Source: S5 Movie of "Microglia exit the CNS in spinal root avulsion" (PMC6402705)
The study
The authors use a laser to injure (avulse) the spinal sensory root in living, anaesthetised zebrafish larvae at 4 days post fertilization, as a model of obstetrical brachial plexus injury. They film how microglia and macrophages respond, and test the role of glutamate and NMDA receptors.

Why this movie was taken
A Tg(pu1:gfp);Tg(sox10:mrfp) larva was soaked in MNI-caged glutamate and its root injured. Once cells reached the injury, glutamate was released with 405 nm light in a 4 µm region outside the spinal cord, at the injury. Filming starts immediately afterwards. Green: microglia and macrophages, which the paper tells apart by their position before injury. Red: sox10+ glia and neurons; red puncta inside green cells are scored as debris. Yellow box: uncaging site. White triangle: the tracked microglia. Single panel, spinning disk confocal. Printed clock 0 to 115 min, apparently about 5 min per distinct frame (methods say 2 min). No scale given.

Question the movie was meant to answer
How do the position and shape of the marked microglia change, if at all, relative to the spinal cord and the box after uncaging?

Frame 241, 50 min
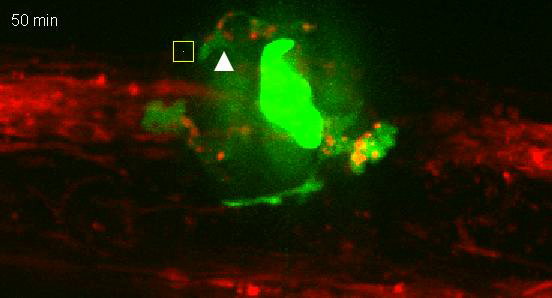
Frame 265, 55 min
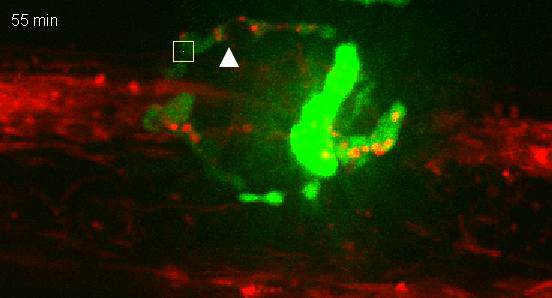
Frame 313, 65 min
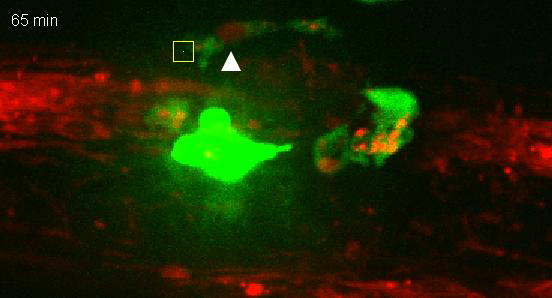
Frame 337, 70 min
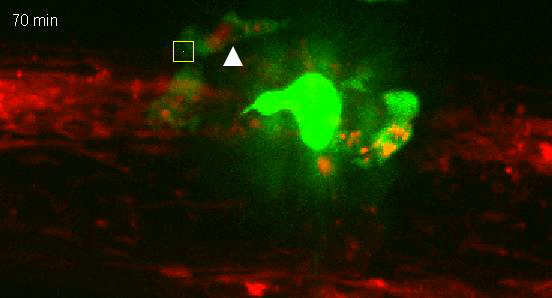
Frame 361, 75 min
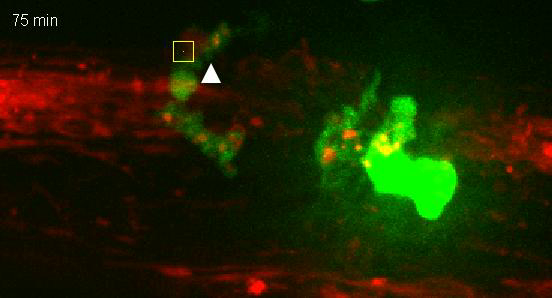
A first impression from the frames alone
A second microglia fills the vacated place, and later returns of the tracked cell stop at it. Seen: while the margin is free, the tracked microglia returns fully and reaches deep into the cord (20-25 min). By about 50 min the third cell sits near the place it left and stays to the end. After that, the tracked cell's inward moves at 75-80 and 95-110 min stop at the margin, against the third cell, and it goes out again at 85-90 and 115 min. Established: microglia tend to keep separate territories. Inference: the third cell may backfill the empty territory and then block re-entry by contact repulsion or by physically occupying the opening. One cell pair cannot separate this from lasting attraction outside.

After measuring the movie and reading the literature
Later re-entries stop beside a second immune cell
In one injured fish, another microglia settled near the place a first one had left, and both of the first cell's later returns stayed shallow, but so did one of its two earlier returns into the empty gap, so blocking is untested.

The tests that would show blocking could not be run: there is no z data, no ablation of the margin cell, and no second larva with the same arrangement. One of the two natural comparisons came out against it. What follows is one cell pair.

When a spinal sensory root is torn, microglia can leave the cord, and many return. The first reader noticed a second cell settling where the marked microglia had been, and later returns stopping beside it.

The movie holds 24 images, and tissue slides beneath the fixed box, so depth was measured from the drifting cord margin. A third green cell with its own debris approached at 45 min and lay just under the margin from 50 min, outlined in 13 of 14 images. Clear gaps at 90 and 115 min show two objects. With the margin empty, 1 of 2 returns was deep: 80-122 px at 15-25 min. With the third cell present, 0 of 2 was deep: 26 px at 75-80 min, 17-18 px at 95-100 min. At 105-110 min the outlines merge; the tracked cell's bright cargo then lay 6-10 px inside, above the neighbour's at about 37-40 px.

The other empty-margin return counts against blocking. At 35 min a thin tip reached 49 px, but the bright cargo stayed 9 px outside the margin, so by cargo this free visit was shallower than the occupied one at 100-110 min. The cell left by 40 min and was already outside when the third cell arrived. Lobe ownership at 70-85 min is uncertain.

None of five other movies repeats the whole pattern. In S7 two microglia meet and turn. In S3 neighbours spread toward the vacated area, yet the tracked cell re-enters onto a neighbour's process and stays from 460 to 485 min. S10 shows return with no visible neighbour. S2 and S6 do not test it.

The paper already reports turning after 83.33% of microglia-microglia contacts, return of emigrants, and filling of space after macrophage ablation. It makes macrophages the barrier. Its Fig 3D shows this larva but, by eye, ends at the movie's 25 min image, labelled 120 min, with the box farther right. Tiling work supports mutual repulsion in general.

Seen: a neighbour takes up a place at the cord edge and the tracked cell meets its outline twice. Untested: contact in depth, blocking and cause. The simplest reading is a weakening inward drive with ordinary contact behaviour. Ablating the margin cell while the emigrant is outside, with z-stacks, would decide.

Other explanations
1. Contact repulsion or physical occupation by the third microglia, about 25%. For: mask depth drop; masks abut at 75-85 and 95-110 min, then gaps at 90 and 115; S7; the paper's 83.33% turning. Against: abutment lasts 3 images in one visit and 4 in the other, without prompt retreat; the 35 min free visit was shallow by cargo; in S3 a cell moves inward onto a neighbour's process and stays, 460-485 min.
2. Lasting attraction outside (debris, the bright macrophage or residual glutamate), about 15%. For: outside 40-70 min before any contact with the third cell; mask gap to the bright outer cell 1 px at 90 and 115 min. Against: gap is also 1 px at 105 min, while the cell is inside; the paper reports microglia turning from macrophages in 88.88% of contacts; a 5 ms glutamate pulse should disperse in minutes (inference).
3. Different depths or misassigned lobes as the whole story, about 5%. For: no z; lobe ambiguity. Against: gaps at 90 and 115 min.
Drift alone is rejected: 8 px in y beside the site.

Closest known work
PMC6402705 (source, opened): nearest. Same cells and injury; microglia-microglia contact followed by turning in 83.33%; return of emigrants; filling of space after macrophage ablation. Left as new: one instance of a microglia settling beside an emigrant's place and meeting it at the root opening; blocking is not shown.
PMC12157663 (opened, passages): microglial tiling, mutual repulsion, brief contacts in culture, prolonged by CD72 protein. Mouse; no CNS exit.
PMC11524473 (opened; the word search returned little): same laboratory, microglia clearing microglia in developing zebrafish; nothing on re-entry found.
PMC8608893 and PMC4553390 (abstract openings only): retinal microglia spacing; zebrafish spinal microglia engulfing killed neurons.

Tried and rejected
Fixed-frame depth: rejected, tissue drifts under the box. First watershed: leaked into macrophage glare and had an inverted annotation mask. Replaced by hand-set windows, thresholds and seeds per image, which are my choices and assign the 75-80 min lobe to the tracked cell. Watershed depth at 105-110 min: merged, not used. Weak red peaks near the margin: rejected as cargo, since similar peaks persist when the cell is out. Macrophage gap at 85 min (43 px): seed component missed the upper arm, not used.

